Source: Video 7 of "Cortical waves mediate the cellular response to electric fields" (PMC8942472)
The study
The authors electrically fuse Dictyostelium discoideum cells into giant cells, place them on flat or nanoridged surfaces, apply a constant electric field, and film actin waves in the cell cortex and cell movement. Fields of view can also contain single cells.

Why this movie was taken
It is one of a set testing different field strengths. Here the field is 10 V/cm, applied at 0 min, with the cathode (-) on the left and the anode (+) on the right, as the printed label shows. The cells are on a ridged surface; the ridge direction is not stated for this movie. The methods say electrotaxis experiments used aca-null cells, which do not relay cAMP signals, starved for 2 h. The single grey channel is LimE-RFP, which reports filamentous actin, imaged by confocal microscopy at the basal surface, against the substrate. One frame every 10 s; printed clock (read as min:s) 00:10 to 50:00. Many file frames are duplicates. Scale bar 10 µm.

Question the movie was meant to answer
At this field strength, do the basal actin signal and the cells' shape or position change over time, and if so, how and in what direction?

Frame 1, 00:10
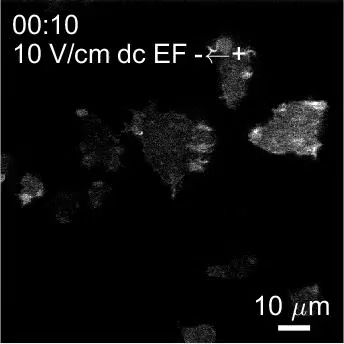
These are Dictyostelium cells, some probably fused giants: the two largest basal footprints span roughly 25-30 µm, whereas the smallest, about 7 µm across, fit single cells. LimE-RFP binds filamentous actin, so local bright patches report where the cortex against the ridges is polymerizing actin. In this organism, Ras/PI3K signalling and Arp2/3-driven branching form an excitable network: activity ignites, spreads as a wave and is quenched by delayed inhibition. Waves reaching the edge can push out protrusions, while myosin II contracts the rear. Ridges are known to guide such waves. Because aca-null cells do not relay cAMP, neighbours should not steer each other that way, and the experiment asks whether the field alone biases actin and movement. Starved Dictyostelium usually migrate toward the cathode.

Ten seconds into the field, the cells share no common polarity. The central giant concentrates F-actin in three short streaks on its anode-facing side, with a weaker patch at the opposite edge; the streaks run roughly along the field axis and may follow ridges. Its brighter neighbour toward the anode carries actin at its tapered cathode-facing tip and also at its anode-side corners. This probably reflects activity from before the field, making it a near-baseline state. Overall brightness differences between cells may simply reflect reporter expression or substrate contact.

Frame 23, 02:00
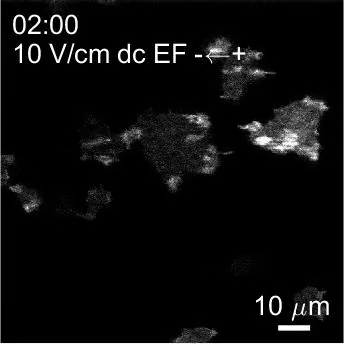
The cells are igniting new actin activity, but without a shared direction yet. In the bright giant, LimE-RFP patches appear along one flank by 00:30, then multiply and merge into a bright band by 02:00, while most of the remaining basal cortex stays dim. Such local growth over tens of seconds fits an excitable network recruiting neighbouring cortex through Ras/PI3K and Arp2/3, though this reporter shows only the F-actin. Its cathode-facing tip stays active and puts out a thin projection.

The central giant still favours its anode-facing side, where separate streaks regroup into two clusters and a fine process extends anodeward; fresh actin also lights its tapered end. The cell above it likewise sends a thin process anodeward from an actin streak. Streaks parallel to the field now recur in several cells, strengthening the guess that ridges run that way. Neither giant has clearly moved, so the field, if sensed, has not yet overridden existing or spontaneous activity.

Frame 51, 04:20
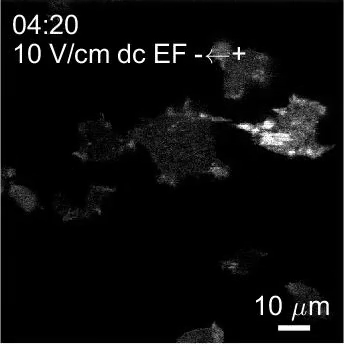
Actin activity is dying down on the anode-facing sides of two cells while it persists toward the cathode in a third, a possible first hint of field bias. In the central giant, the middle streak fades by about 03:10. The upper cluster spreads cathodeward along the edge and thins, leaving a fine process reaching almost to the neighbour's tip, while the lower cluster shrinks to one corner patch. The cell above withdraws its anodeward process by 02:50, and its streaks dim. Delayed inhibition ending each burst could explain this without the field.

The bright giant keeps a band for over two minutes, now concentrated in its cathode-facing half with new patches near the tip. Sustained excitation or ridge-stabilized actin would fit better than a brief pulse. Yet its lower anode corner also extends a process, and neither giant's body has clearly shifted. The central giant's new small projections point across the field axis, so any directional response remains partial.

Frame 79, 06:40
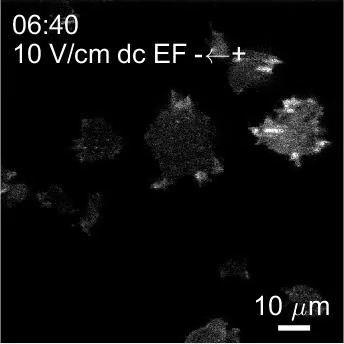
The giants are remodelling their attachments, and the hint of cathode bias at 04:20 now looks weak. The central giant withdraws both ends lying along the field: its fine anodeward process disappears by 05:30, and its tapered cathode end shortens, leaving a gap from the neighbouring cell. Meanwhile, F-actin gathers in a projection on one flank and in small feet on the opposite flank, so the cell now reaches across the field axis. Myosin-driven retraction where actin bursts have ended probably explains the lost ends, but nothing yet shows that the field chose this axis.

The bright giant's band narrows to one streak, as delayed inhibition would predict. Its cathode-facing tip retracts about 5 µm, while new actin patches strengthen on its upper cathode-facing edge and a foot extends across the field. The cell above re-ignites its anode-facing side from 04:50; its patches consolidate into streaks at a pointed anodeward corner while its opposite lower end draws in. Responses therefore remain cell-specific, without collective cathodeward movement.

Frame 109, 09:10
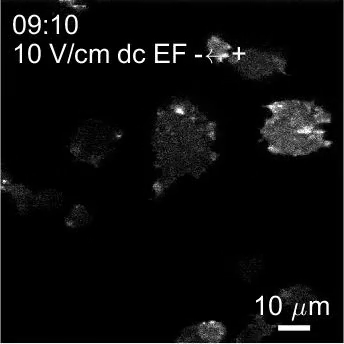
Actin excitation is relocating within the cells, and in the bright giant it now swings away from the cathode. That giant's cathode-side streak fades by about 08:00 and its tip withdraws roughly 3 µm, while a new streak ignites near the anode side at 08:20 and strengthens. The old patch dies as the new one forms without visibly travelling between them, so this is probably independent re-ignition. Its upper corner still points cathodeward.

In the cell above, streaks shift about 5 µm cathodeward from the anode corner between 06:40 and 08:00, then go out. This is compatible with a short wave or successive firing, trailed by inhibition. Its lower end draws in, flattening it along the field.

The central giant resorbs its forked flank projection into an F-actin arc, then a compact spot, while small patches light its anode-facing edge and its cathode-side edge retracts slightly. One small cell rounds up and shifts cathodeward, another anodeward, so no shared bias is evident.

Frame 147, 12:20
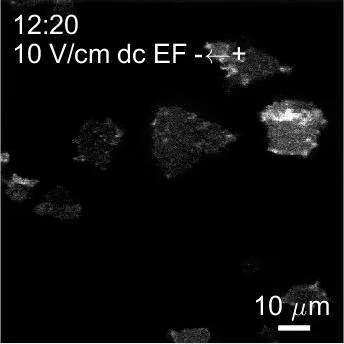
Smaller cells begin drifting cathodeward while the giants still do not. The small cell below the left-hand cell shifts about 6 µm cathodeward and spreads until it meets a fainter cell beside it, and a cell near the lower boundary shifts about 5 µm the same way. This could be early electrotaxis, but two cells, one of them partly out of view, are too few to exclude random motility.

The central giant does the opposite. Its anode-facing patches merge by 10:20 and the edge advances about 6 µm into a wedge by 11:50, consistent with Arp2/3-driven protrusion. LimE-RFP then dims, leaving a taper, while the old flank foot is resorbed.

In the bright giant, the anode-side streak dies as the cathode-side corner flares. From 10:50 this activity spreads anodeward and joins anode-side patches, forming a band across the cell by 12:20. Stepwise recruitment of neighbouring cortex fits an excitable wave, probably guided by ridges along the field. The lower half narrows, perhaps by contraction.

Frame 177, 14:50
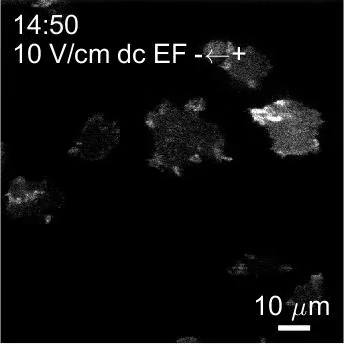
The bright giant is now polarizing toward the cathode, the clearest match so far between actin activity and field direction. From about 13:10 the anode half of its band dies while the cathode corner keeps firing, and by 14:50 that corner has advanced about 4 µm. Arp2/3-driven protrusion fed by the surviving wave is a likely cause. The anode edge barely moves, so the cell is stretching rather than migrating.

Other cells lose anode-side extensions. The cell above keeps its anodeward tip until about 14:00, then retracts it by roughly 6 µm, probably through myosin II contraction, while cathode-side patches persist. The central giant blunts its anode wedge by 13:40 but lights several feet around its perimeter, including a new anodeward process, so its excitability has risen without a single front.

The small cell that was drifting cathodeward at 12:20 keeps going until it abuts the brighter cell at the far cathode side; with the fainter cell it overlaps, its anode end shifts about 5 µm. A field bias is plausible, but still uneven.

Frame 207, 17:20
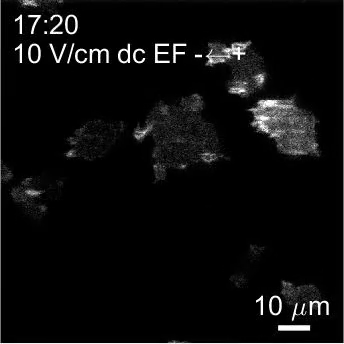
Cathode-facing cortex is now becoming the favoured site of actin activity in several cells, extending the bias suggested at 14:50. In the bright giant, LimE-RFP spreads from the upper cathode corner down most of the cathode-facing edge by 17:20, as parallel streaks along the field axis. This stepwise recruitment fits an excitable wave probably guided by ridges, with the anode half left dim. The tip does not advance and the anode edge draws in only about 2 µm, so front specification precedes net migration.

The central giant's anodeward process lengthens until 15:40, then shortens, while cathode-edge actin gathers into a hooked process reaching about 4 µm out. The left-hand cell also fires a cathode-side foot, and a faint small cell near the lower boundary withdraws its anode end by about 9 µm.

The cell above is mixed: strong streaks line its contact with a small, round cell on its cathode side, some of them in that neighbour, while patches also ignite at its own lower end and anode edge. The field probably biases excitability without abolishing spontaneous firing.

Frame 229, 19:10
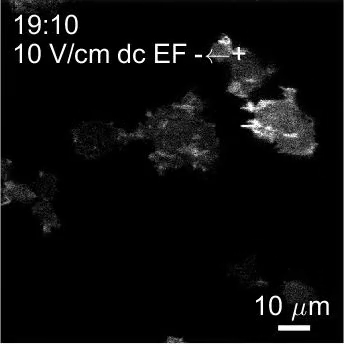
The bright giant is turning its cathode-facing wave into protrusions. LimE-RFP breaks from a near-continuous edge band into two clusters, and from about 18:20 spikes grow from them along the field axis, taking the tip roughly 2.5 µm cathodeward. Delayed inhibition may silence the cortex between them while Arp2/3 keeps pushing at the survivors, perhaps along ridges. The anode edge barely moves and another process grows across the field, so most of this is stretching, although the footprint's centre shifts about 1.5 µm cathodeward.

The central giant's cathode-side process reaches its left-hand neighbour and they appear joined by 18:40, though the neighbour may contribute. Its anode process is lost, while lower-anode activity disperses into patches spreading inward, consistent with recruited excitation.

Bias remains uneven: the left-hand cell loses its cathode foot, weakening that example from 17:20. The streaks at the cell above's cathode side fade, leaving a compact ring-like spot in the small round cell pressed against it. Among the clustered small cells, one shifts at least 3 µm cathodeward while another extends across the field.

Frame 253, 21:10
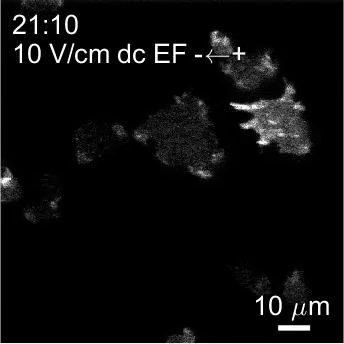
The bright giant now combines a cathode-side push with withdrawal behind. Its upper LimE-RFP spike sharpens into a finger along the field axis and its tip gains about 4 µm; the lower one hardly advances. The anode edge draws in by roughly 2 µm, perhaps through myosin II contraction. Since 09:10 the centre of its footprint has moved nearly 6 µm cathodeward, so stretching is becoming slow net movement of the whole cell.

The central giant quenches its basal interior. Its scattered patches fade by about 20:10, leaving actin at the perimeter, mainly the cathode tip and lower anode corner. This fits inhibition behind an outward-spreading burst. The bridge to its left-hand neighbour thins and parts by 21:10, leaving an actin-rich tip on each side, so the joining at 18:40 was probably transient contact, not fusion.

The cell above runs against the field: its lower cathode-side patch dies while anode-side actin flares from about 19:50. At the far cathode side, a small cell withdraws its anodeward tail by about 4 µm, as cathodeward movement would require.

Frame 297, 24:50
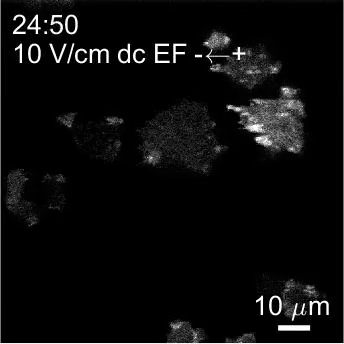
The bright giant goes through another cycle of excitation, and its cathode-facing cortex leads again. Its interior LimE-RFP streaks die by about 22:30 and its lower cathode finger withdraws, as delayed inhibition would predict. From 23:40 patches re-ignite at that finger's base, then farther down the edge, and by 24:50 streaks line most of the cathode side. Recurrence there suggests a lasting bias in excitability, although the upper anode corner also brightens. The tip gains only about 1 µm while the anode edge draws in roughly 2 µm. With both edges displaced, the footprint's centre now lies about 5.5 µm cathodeward of its start, and 6.5 µm from its position at 09:10: slow net movement, about 0.4 µm/min, though not proof that the field drives it.

The cell above reverses its earlier opposition: its anode-side actin fades by 23:00, then a cathode process grows about 3 µm with new central streaks, though its anode tip soon re-ignites. The left-hand cell sends an actin-rich process about 5 µm cathodeward but keeps an anode-side foot.

The central giant quenches nearly all its edge patches and rounds off its cathode tip, then fires weakly at its lower cathode side and extends a small anode process. Its body stays put.

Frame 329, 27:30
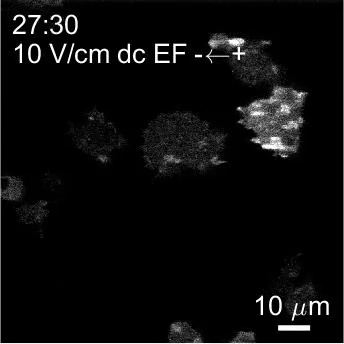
The bias toward the cathode weakens here, as several cells give up cathode-side protrusions. The bright giant's tip withdraws about 3 µm while its anode edge and centre stay nearly put, so the slow advance stalls. Its actin activity moves from the cathode edge to a strong streak along the lower margin, which lengthens from 25:50, peaks around 26:40-27:10 and then breaks up as patches light the interior and anode side. Spreading excitation, guided by ridges and followed by inhibition, could explain this.

The cell above quenches and resorbs its cathode process, drawing that side in by roughly 6 µm, and the left-hand cell loses its cathode process and rounds up. The central giant pulls in its upper edge while firing along its lower side and broadening anodeward.

The curved body at the far cathode side resolves into two by 26:40. Two separate cells had come into contact there before 24:50, so this is touching cells parting, not fission. The upper one moves cathodeward, its partner does not.

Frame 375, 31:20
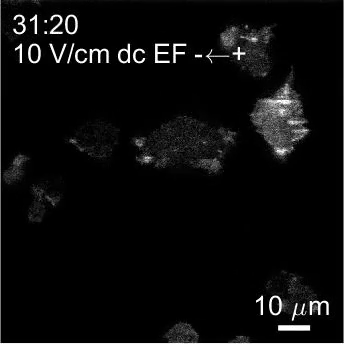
The bright giant loses cathode-side excitation and re-elongates across the field, so its earlier bias is reversing. A streak at its cathode tip strengthens from 28:10 and joins upper anode-side patches as a diagonal band by 29:30, consistent with excitation recruiting neighbouring cortex. The cathode end then goes dark first and retracts, about 4 µm overall, perhaps as myosin II contracts cortex left by the burst. Meanwhile actin spikes lengthen at the anode edge and a fine process extends about 6 µm across the field.

The central giant instead stretches both ways, gaining roughly 3 µm per end as actin feet ignite at its cathode edge by 30:10 and its anode feet persist. That is symmetric spreading, not migration.

Only the left-hand cell favours the cathode: its anode foot dies after 29:30 and a cathode-side process replaces it. At the far cathode side, the upper small cell turns across the field, so its cathodeward run was brief. After half an hour, any field bias looks weak and reversible.

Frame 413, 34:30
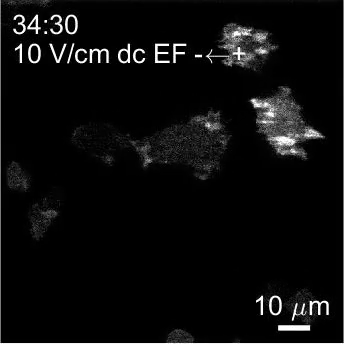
The bright giant becomes excited at both ends along the field, so its cathode loss at 31:20 turns into two competing fronts. It resorbs the process across the field (about 6 µm) while anode spikes gather into a cluster from 32:30; activity then spreads inward along the lower margin, and an actin-rich wedge advances roughly 5 µm anodeward. At the cathode side, a finger appears by 32:30, and streaks re-ignite beside it by 34:30. These fronts probably arise independently and stretch the cell rather than move it.

In the cell above, patches along the upper margin and anode side multiply from about 32:50 until F-actin covers most of its base by 34:30, as its lower end draws in and its lower cathode flank fills out. A separate small, round cell pressed against its upper cathode side fires strongly at the same time, so part of the activity there is not its own.

The central giant broadens its anode half across the field as feet there fade and new ones fire, tapering its cathode end. The left-hand cell loses its cathode process and extends anodeward until the two touch by about 33:30, probably renewed contact rather than fusion. Field bias remains cell-specific.

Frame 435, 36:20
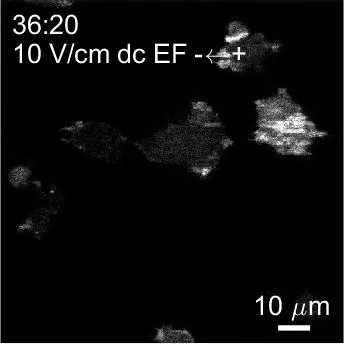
Actin excitation shifts toward the cathode in several smaller cells, while the bright giant's two competing fronts join. In that giant, LimE-RFP streaks lengthen along the field from both sides and span the base by 35:30. By 36:20 the strongest activity is central and toward the anode, and the cathode corner has dimmed. This fits recruitment along ridges followed by inhibition; the small edge changes are not net migration.

The cell above quenches its centre and anode half but keeps two actin clusters on its cathode side, with its lower cathode flank advancing about 1.5 µm. The left-hand cell parts from the central giant by about 35:10, supporting contact rather than fusion, then extends actin-rich processes about 3.5 µm cathodeward. The lower boundary cell and one far cathode-side cell each extend roughly 4 µm the same way.

The central giant dissents: it loses its cathode feet, while a lower actin ring condenses into a bright foot and an upper lobe grows across the field. Field bias is more widespread here, but not universal.

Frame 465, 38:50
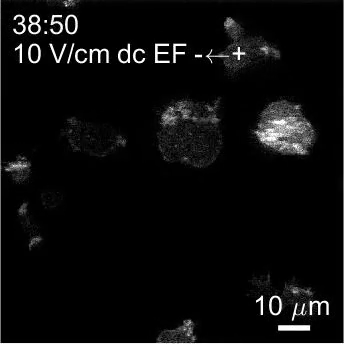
The two giants round up by losing extensions along the field, while actin excitation stays confined to part of each base. The central giant's tapered cathode end withdraws about 7 µm and its anode edge about 3 µm, probably through myosin II contraction after its lower foot goes dark near 37:10. In its upper lobe, one actin patch opens from 36:50 into separating streaks and then a broken ring whose strongest side is cathodeward by 38:50. This fits an excitable wave with a refractory centre, its straight lower border perhaps set by a ridge.

The bright giant's activity regains its cathode corner from about 37:10, then dims into separate streaks. Its anode tip draws in about 3.5 µm while the cathode edge holds, so this is polarized contraction rather than advance.

The wider bias noted at 36:20 does not last: the cell above quenches its lower cathode cluster and ignites anodeward, and the lower boundary cell switches to an anode-side patch. Only the upper far-cathode cell strengthens a cathodeward streak.

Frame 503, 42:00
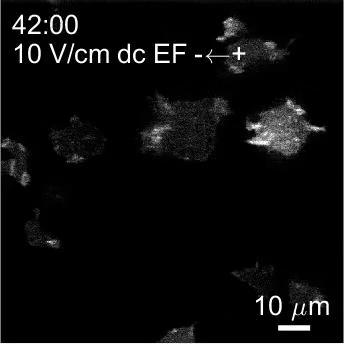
The central giant's excitation now reaches its edge and becomes protrusion. Its LimE-RFP ring breaks into separate sectors by 40:00. Two cathode-side clusters reach the membrane and push that edge out about 5 µm, while a weaker remnant advances the upper anode corner roughly 3 µm. The dim interior between them fits refractory cortex behind an outward-spreading wave. Below that corner the anode side draws in, so the cell gains some cathodeward bias while still stretching.

The bright giant also shifts activity to its perimeter: interior streaks persist until about 41:30, then fade as cathode fingers and an opposing anode spike each extend about 3 µm.

The left-hand cell gives a clearer shift, losing its anode foot, drawing that end in about 6 µm and advancing cathodeward by about 3.5 µm, probably by coordinated protrusion and contraction.

Others still dissent: the upper far-cathode cell elongates across the field, its lower neighbour extends an actin-rich foot anodeward, and the cell above re-ignites on both sides.

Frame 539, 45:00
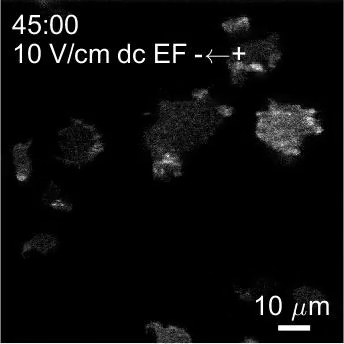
Excitation in the central giant now travels along its edge, turning its cathodeward gain at 42:00 into elongation diagonal to the field. Its inner cathode-side streak fades by about 44:30, while the lower cathode-edge cluster intensifies and builds a lobe reaching about 6 µm across the field. Meanwhile the upper anode remnant splits by 43:30 into two actin-tipped processes, and the lower anode side draws in, probably through myosin II contraction. Competing fronts at opposite corners fit a wave broken into sectors around refractory cortex.

The bright giant loses its cathode fingers by about 43:00 and withdraws roughly 3 µm there; from 44:00 a streak lights its upper edge along the field, probably ridge-guided, and activity strengthens at the anode corner. The left-hand cell also gives back part of its advance, firing anodeward.

Against this, the cell above retracts its anode process while its lower patch spreads anodeward, and the lower boundary cell extends about 5 µm cathodeward. The lower far-cathode cell swaps its anode foot for a cathode-side tip. Any bias remains transient and cell-specific.

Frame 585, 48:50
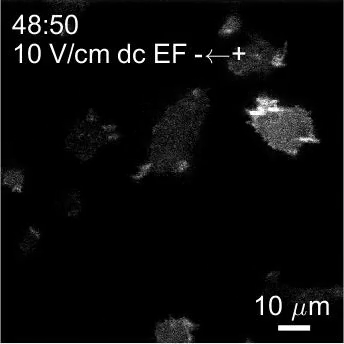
The bright giant's excitation swings back to its cathode corner and drives protrusion there, reversing its retreat at 45:00. From 45:40 LimE-RFP flares at that corner and in an upper process; the two enlarge and by 48:50 form bright streaks along the field, probably ridge-guided. The corner gains about 3 µm while most anode patches die, but an anode spike persists and that edge retreats only about 1 µm.

The central giant's lower lobe fires parallel streaks, then feet by 47:00, and quenches, leaving a process that extends roughly 6 µm cathodeward. Its anode processes lose actin and that side withdraws about 7 µm, probably through myosin II contraction. It therefore shifts cathodeward while becoming narrower along the field.

The left-hand and lower boundary cells instead shift anodeward, the latter losing its gain at 45:00. The cell above resorbs a brief cathode process and fires an anode spike. The upper far-cathode cell moves about 3 µm cathodeward. Both giants now favour the cathode, but the population does not.

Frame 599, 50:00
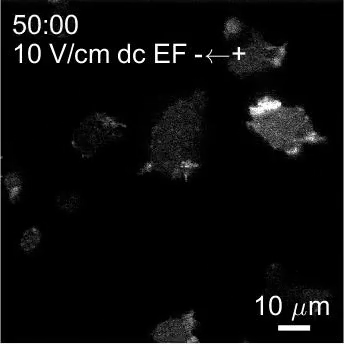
The giants keep firing actin at opposite ends, so the shared cathode preference at 48:50 is not becoming migration. In the bright giant, LimE-RFP streaks at the cathode-side corner fuse into a compact cap by about 49:30. This is probably local recruitment of excitable cortex, but the tip does not advance. Instead, its anode spike extends about 2 µm and a lower foot brightens.

The central giant withdraws its cathode process by about 2 µm. Its lower anode-side patch spreads into a streak along the field, then sends a thin spike across it. The left-hand cell shifts about 2 µm anodeward, its cathode edge retracting as its anode side extends. The cell above spreads its anode-side actin inward and along that edge, while the upper far-cathode cell extends across the field.

Over 50 minutes, basal actin and shape change repeatedly, but cathode bias remains intermittent, without sustained common migration. Spontaneous excitability probably dominates a weak field influence; without a no-field comparison, even that influence remains uncertain.

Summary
In these Dictyostelium cells, LimE-RFP shows F-actin bursts igniting in the basal cortex, recruiting neighbouring cortex and fading within minutes. This fits an excitable Ras/PI3K-Arp2/3 network with delayed inhibition, although the movie shows only F-actin. Bursts that reach the edge often become fingers or lobes, and edges left without actin often retract, probably through myosin II.

At 00:10 the cells share no polarity. At 11:50 the central giant pushes a wedge anodeward. The bright giant's activity spans its base by 12:20, survives at the cathode corner at 14:50, and lines the cathode side again at 17:20 and 24:50. Meanwhile the whole cell moves: its footprint's centre shifts about 6.5 µm cathodeward from 09:10 to 24:50. The bias lapses from 27:30 to 31:20, the cell slides about 3 µm back by 36:20, and fronts at both ends compete from 34:30. An actin patch in the central giant opens into a broken ring by 38:50, whose fragments push its edges out by 42:00. Both giants favour the cathode at 48:50, but by 50:00 actin is again active at opposite ends.

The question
The movie answers partly. Basal actin and cell shape change throughout, with a slow, temporary cathodeward response in some cells but no lasting common direction. The best evidence for cathode bias is the bright giant, whose brightest actin lies cathodeward of its centre in about 80% of sampled frames, and one small cell that starts below the left-hand cell and ends roughly 20 µm cathodeward, nearly all of it by 24:50 (its identity is probable, since it passes through a cluster). Against it, the central giant's actin favours neither end overall, and its centre wanders up to about 5 µm anodeward and returns.

From 00:10 to 50:00 the bright giant gains only about 3 µm cathodeward, the cell above ends roughly 6 µm anodeward, and the lower boundary cell, partly out of view, roughly 7 µm cathodeward. Starved wild-type single cells at 10 V/cm migrate cathodeward with directedness of 0.8-0.9 (PMC6679393), and in this study's 20 V/cm ridged movie a giant travels tens of micrometres cathodeward. The response here is much weaker, and without a no-field period it cannot be separated from spontaneous activity.

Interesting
1. F-actin streaks align with the field axis in both giants throughout. Ridges are the likely cause: streaks share one axis on ridges with no field in the study's related movies, whereas actin on a flat surface shows almost no common axis, with or without the field. Confidence is high that ridges set the axis, assuming they run the same way here, and they do not choose an end. Rotating the ridges relative to the field would confirm it.

2. Giants sustain fronts at opposite ends (34:30, 45:00, 50:00). Their cortex may be too large for one front to suppress others, or the parts of a fused cell may act semi-independently. Confidence is moderate for coexistence, low for cause. Scoring simultaneous fronts against cell size, with a PIP3 or Ras reporter, would test this.

3. The bright giant's cathodeward movement stalls after 24:50 although the field stays on, and its upper cathode-side corner re-fires (13:10, 17:20, 45:40-50:00). The field may bias excitability too weakly to hold one front, or the corner may be a local hot spot set by adhesion, curvature or residual signalling. Confidence is low. Reversing the field while imaging adhesion and PIP3 would show whether the site persists or switches ends.

